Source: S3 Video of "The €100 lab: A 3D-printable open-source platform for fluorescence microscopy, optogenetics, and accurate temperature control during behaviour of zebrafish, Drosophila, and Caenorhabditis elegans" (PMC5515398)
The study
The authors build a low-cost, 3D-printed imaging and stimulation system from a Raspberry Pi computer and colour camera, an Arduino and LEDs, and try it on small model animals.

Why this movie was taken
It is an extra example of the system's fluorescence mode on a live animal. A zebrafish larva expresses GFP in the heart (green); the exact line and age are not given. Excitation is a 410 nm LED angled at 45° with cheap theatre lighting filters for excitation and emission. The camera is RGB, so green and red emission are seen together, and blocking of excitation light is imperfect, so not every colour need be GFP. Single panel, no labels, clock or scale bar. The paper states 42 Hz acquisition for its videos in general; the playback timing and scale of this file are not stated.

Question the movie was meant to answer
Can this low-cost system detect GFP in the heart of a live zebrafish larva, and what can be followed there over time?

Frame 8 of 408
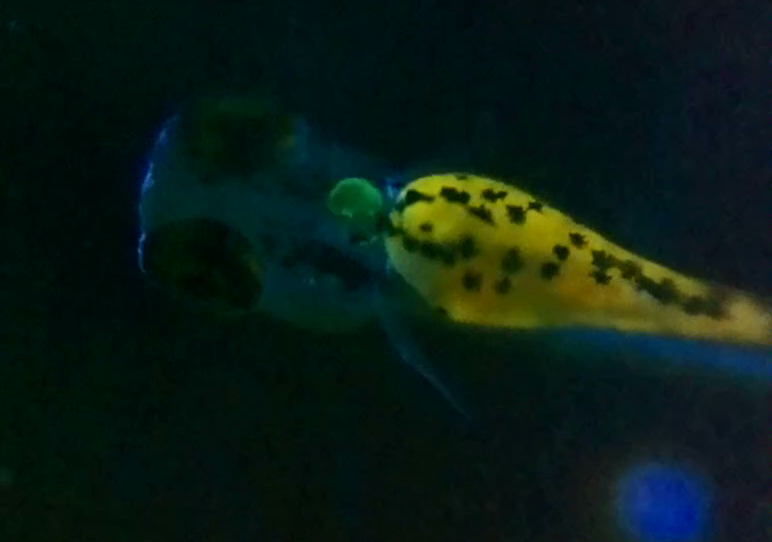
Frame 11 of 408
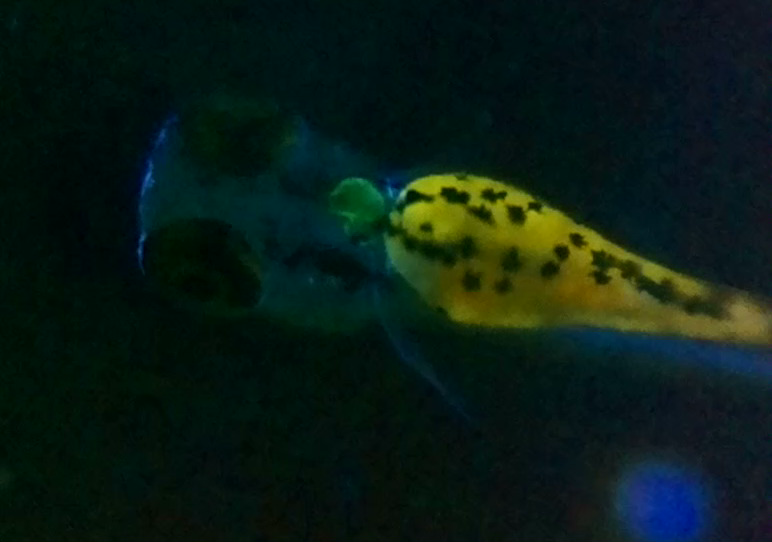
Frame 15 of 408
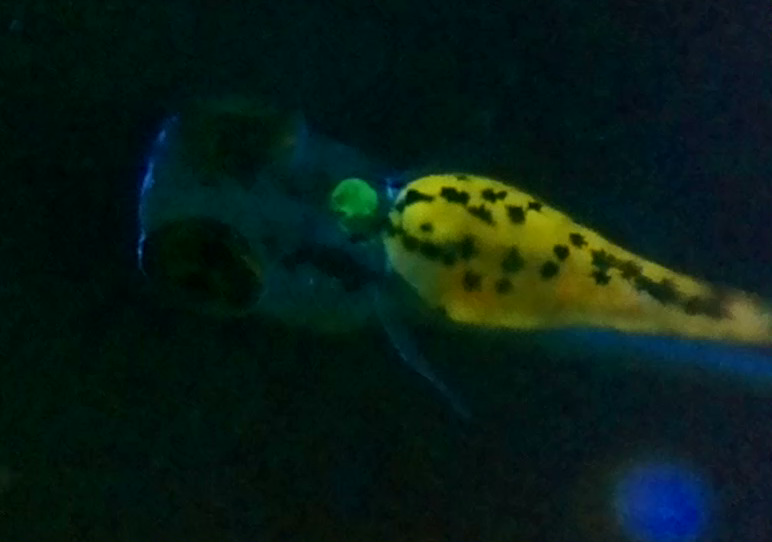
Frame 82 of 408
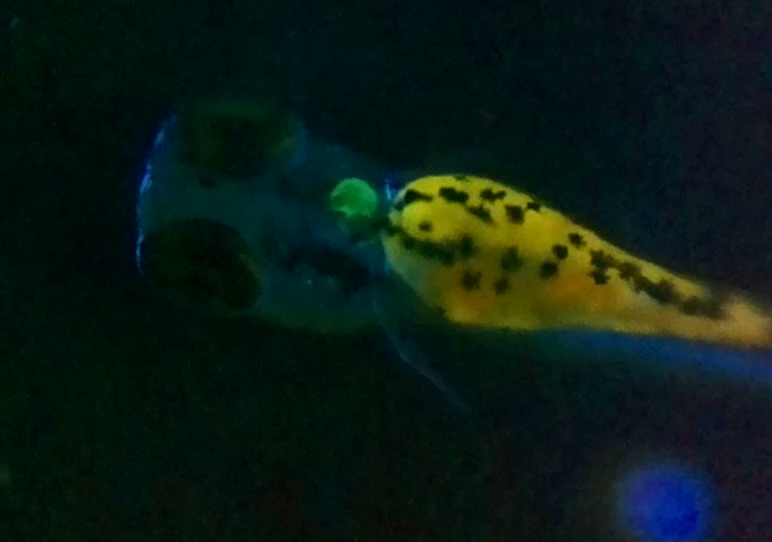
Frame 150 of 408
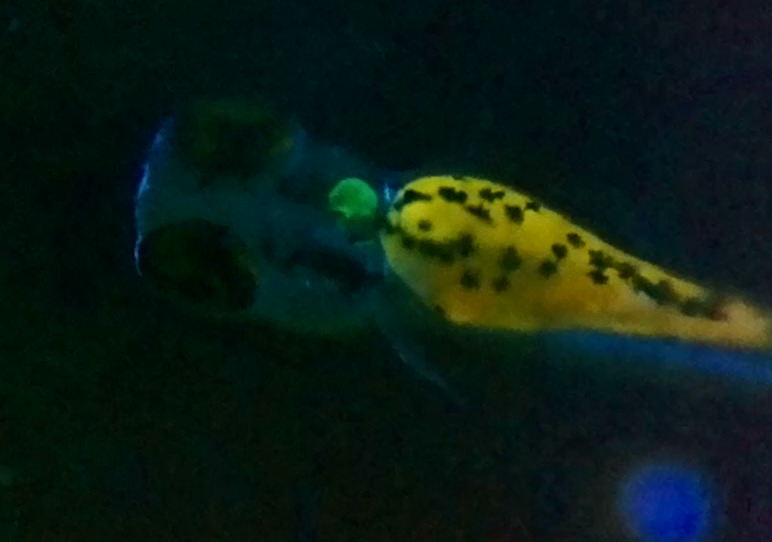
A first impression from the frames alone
Ventricular GFP signal is not conserved through the beat: it falls on filling, so blood may shade the label. Seen: in every beat the chamber widens and dims, the centre more than the rim, then tightens and brightens. The earlier measurement gave a rise in summed signal of about 45% from filled to contracted, whereas packing the same GFP into a smaller outline should leave the sum level. Known: haemoglobin absorbs in the violet, near the 410 nm excitation, and GFP brightness is not itself a calcium or voltage readout. Inference: incoming red cells may shade excitation from the deeper wall, so an ordinary structural GFP line would carry an optical signal related to chamber blood content. Tilt, haze outside the measured outline, background leakage and the camera's nonlinear response are serious alternatives.

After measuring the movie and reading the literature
Filled fish heart glows less, perhaps blood-shaded
In one zebrafish larva with a green-labelled heart, the total green light recorded from the ventricle falls by about a quarter or more at every filling and recovers when it empties; blood absorbing the violet excitation light could explain this but was not tested.

The tests that would decide the cause, a second excitation wavelength and larvae without red cells, cannot be run on this file. What follows separates what is seen from what is inferred.

Seen: this larva's ventricle loses green light when it fills, in 29 of 29 complete beats. The first reader worried about the measured outline; I used a generous fixed region with neighbouring tissue subtracted. The contracted ventricle gives 1.33 ± 0.02 times the filled signal in raw values and 1.73 ± 0.03 after approximate linearisation. Five background patches give 1.28-1.34 raw. Widening the region changes little, rings outside gain no light at filling, yolk and nearby tissue stay within about 2%, and no tested camera exponent removes the change. Its exact size is uncertain because the tone curve is unknown.

The centre changes most: four-fold above background, linearised, while outline area changes about 1.6-fold. Spreading a thin labelled shell over a larger area would itself look rim-bright, so this pattern proves little. The loss in the sum is what needs a cause. It follows area without measurable lag, and the atrial region dims in the opposite phase, 29 of 29 beats.

Inferred: blood shading would explain this. Haemoglobin absorbs strongly near 415-430 nm, the lamp is 410 nm and drawn on the far side of the specimen, and shading half the label allows up to a two-fold change. The filled atrium is darker in blue than all five comparison patches in every beat, but a clear cavity could look so too. Against it, the filled ventricle's blue falls below tissue in every beat for only two of five patches (22, 12 and 2 of 29 for the rest). In the transmitted-light movie the heart has the same colour slopes as bloodless regions. Neither test shows absorption.

The main rival is movement, with wall rotating out of view. Published zebrafish work saw cardiac fluorescence rise in systole and assigned it to motion; its calcium-insensitive control also fluctuated. Focus alone should not remove light from a generous region; hiding could. An indicator line is not excluded because the line is unstated.

The source paper does not report the heart signal. Blood occlusion of GFP is known in mouse cortex. I rate blood absorption the largest cause at about 45%, from one heart in one larva. Alternating 410 and 488 nm would settle most of it.

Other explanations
1. Geometry, tilt, focus, or labelled wall hidden behind atrium, pigment or scattering tissue: about 0.33 as main cause. For: the heart moves in depth; published zebrafish hearts show the same systole-bright pattern, attributed to motion and focus. It also explains the atrium. Against: a generous region should keep defocused light; no halo. Hidden wall is not excluded.
2. Camera response or processing: about 0.10. For: unknown tone curve, 8-bit compressed video, red clipped to zero in the heart; the control panel screenshot shows automatic exposure and white balance available and selected. Against: ratio still 1.18 (1.12 in a large box) at exponent 0.3, 1.33 at 1; yolk and background are steady. An unusual contrast curve could change the size.
3. Genuine reporter change (unstated calcium indicator, pH): about 0.09. For: line not given; brightness peaks in contraction. Against: paper's title calls it GFP; no lag from area of a bin or more, weak evidence at about 24 ms.
4. Flicker or bleaching: below 0.03. Against: steady yolk; beat maxima drift up (100 to 112), not down.
The two first explanations can act together and are not separated by this movie.

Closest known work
PMC8771564 (opened): nearest. In zebrafish larvae with myl7:Twitch-4, excited at 440 nm, both emission channels rise in systole and fall in diastole "due to the movement of the heart"; a calcium-insensitive ECFP-EYFP heart line also fluctuates, attributed to motion and focus. Same organ and direction. Differs: region intensities; no summed-signal conservation test and no blood absorption in the passages read. Left as new: a summed loss in a fixed generous region under 410 nm excitation, 29/29 beats in one larva, and blood shading as its possible cause.
PMC7555812 (opened): calcium-insensitive heart construct changes in parallel channels during beating, attributed to motion.
PMC12119086 (opened): blood occludes GFP signals in mouse cortex ("hemodynamic occlusion"). Same proposed mechanism, different organ.
PMC9879988 (opened): haemoglobin Soret band and zebrafish red-cell spectra.
PMC13634864 (opened): larval zebrafish heart rate by photoplethysmography, without GFP.
PMC11118826 (opened): fluorescence distortion treated as motion past fixed regions.

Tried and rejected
Ventricular blue below tissue at filling: stated in my first version from one patch; fails with other patches (22/29, 12/29, 2/29; 29/29 in two), so withdrawn. S1 heart blue/green slope (1.7-3.0 at six hand-picked points): non-blood regions gave 1.48-1.73 against 1.58 in the heart, with blue near its floor, so discarded. Main-movie blue/green slopes (0.28 centre, 0.41 atrium): entangled with colour mixing. Threshold area: captured atrium and background, changed only 5-19%; replaced by radial outline. Atrial signal summed over a box still changes 1.25-1.52, but the box takes in ventricle and bright neighbours, so it is not a conservation test. Spatial order of dimming: not interpreted. Spectral-peak period: too coarse.

